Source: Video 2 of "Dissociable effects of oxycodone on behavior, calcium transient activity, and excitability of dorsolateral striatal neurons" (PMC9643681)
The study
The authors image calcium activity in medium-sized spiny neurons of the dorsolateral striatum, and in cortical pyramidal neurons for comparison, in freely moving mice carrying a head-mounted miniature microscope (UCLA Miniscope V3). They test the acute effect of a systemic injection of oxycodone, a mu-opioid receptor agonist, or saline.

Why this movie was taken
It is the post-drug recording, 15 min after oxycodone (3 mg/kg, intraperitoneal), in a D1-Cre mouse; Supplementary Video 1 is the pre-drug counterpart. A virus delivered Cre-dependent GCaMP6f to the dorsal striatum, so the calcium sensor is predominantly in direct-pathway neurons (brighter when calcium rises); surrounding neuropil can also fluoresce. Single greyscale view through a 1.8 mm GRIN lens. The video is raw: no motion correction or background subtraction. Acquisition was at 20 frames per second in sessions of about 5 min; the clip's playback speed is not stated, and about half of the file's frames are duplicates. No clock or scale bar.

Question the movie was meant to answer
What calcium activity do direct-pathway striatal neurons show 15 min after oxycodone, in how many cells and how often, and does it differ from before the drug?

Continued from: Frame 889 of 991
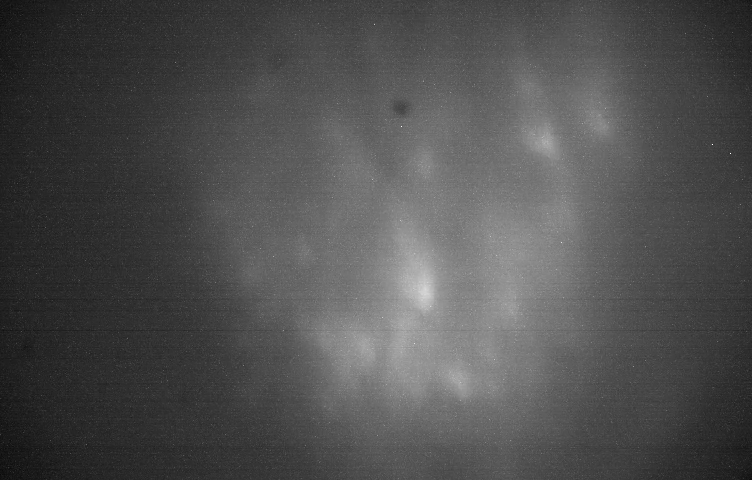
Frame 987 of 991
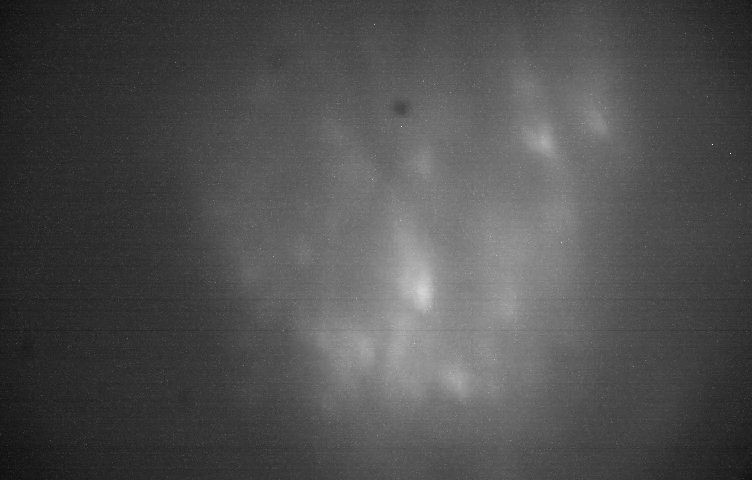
The direct-pathway neurons end the clip as quiet as they began, adding roughly 2.5 s (about 49 distinct images, if none were skipped) for a total near 25 s. The central soma, the pair to one side and the cells near the opposite margin keep steady GCaMP6f fluorescence through a slight shared shift, and no dim neighbour emerges.

For this clip, the answer is no clear event in about six visible cells, or roughly 2.5 cell-minutes. With independent firing at one event per cell per minute, such silence would arise by chance in under a tenth of recordings, so these cells are probably firing more rarely, pausing together or responding poorly. It argues against any strong net activation by dopamine at 15 min. It fits mu-opioid weakening of their excitatory drive, but that remains a guess: a suppressive effect requires these cells to have been active before oxycodone, and saline controls to exclude handling or time.

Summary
Direct-pathway spiny neurons promote movement through the basal ganglia output nuclei. From other work, they rest strongly hyperpolarised and fire when many glutamate inputs converge; dopamine at D1 receptors makes them more responsive. Mu-opioid signalling can weaken some of their glutamate inputs, notably from thalamus (PMC6541437), yet raise dopamine, so oxycodone's net effect must be measured.

Across the clip (frames 1–987, about 25 s if duplicates are the only time distortion), about six probable somata kept nearly steady GCaMP6f fluorescence. None showed a clear rise and decay, no dim neighbour emerged and the neuropil did not flare. The main changes were shared shifts past a fixed dark speck: back to rest at frames 19–29, brief jolts at 261–273 and 721–735, a slow excursion at about 469–621, and the largest at 749–791, about a quarter of a soma width, from which the tissue never fully returned. Cells and glow brightened by about 1–3% when displaced and dimmed as they returned, too abruptly at the jolts for sensor decay. These shifts therefore show brain movement, probably caused by the mouse, and not shared calcium transients. The visible cells probably rarely reached strong firing, and their steady glow is probably resting signal.

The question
The movie answers the question partly. Fifteen minutes after oxycodone, zero of about six visible cells produced a clear calcium event in roughly 2.5 cell-minutes. Frames 29–153, 281–397 and 621–715 show this best, because they span quiet stretches of seconds. Transients of about 3% above the local glow should have been seen in these cells; smaller ones could be missed, so the true rate need not be zero.

The pre-drug counterpart, Supplementary Video 1, shows the same tissue for the same number of frames, and there roughly ten local transients of about 5–20% appear at several sites. Some are in cells invisible until they fire (its frame 199), one is in a process (frame 397) and one is in a broad flare around somata (frame 687). The same test found none after oxycodone, so direct-pathway activity is clearly lower in this pair of clips. That fits opioid suppression and argues against strong activation. It does not prove the cause: these are two short clips from sessions of about 5 min, the behaviour is unseen, the tissue baseline is about a quarter dimmer afterwards, and saline controls are needed to exclude handling and time.

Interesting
First, the central soma outshines its neighbours throughout (frames 1, 479, 987), but it and the side pair stood out far less before the drug, when a cell near the opposite margin was brightest. Fixed sensor overexpression alone would not explain such a change. Resting calcium may have risen in these cells, or the tissue may have settled at a slightly different depth under the lens; confidence is low. Tracking them continuously through the injection, at several focal depths and beside a calcium-insensitive label, would separate these.

Second, the brain shifts repeatedly without a visible neuronal response (frames 267–397, 479–523, 721–749). These cells may belong to ensembles for other actions, or their drive may be weakened. One side-pair site did brighten before the drug, so that cell, if the same, was probably able to report activity. Confidence is low, because the behaviour is unseen. Synchronised video, a head accelerometer and motion-corrected traces before and after drug would separate these, with glutamate and dopamine sensors to test the inputs.

Third, a narrow dark lane crosses the labelled tissue between the central soma and the fixed speck (frames 267, 479, 749). It could be a blood vessel or an unlabelled fibre bundle that excludes expressing cells; confidence is low. An intravascular dye and myelin staining would identify it, and a vessel would let opioid effects on blood flow be checked as a confound.

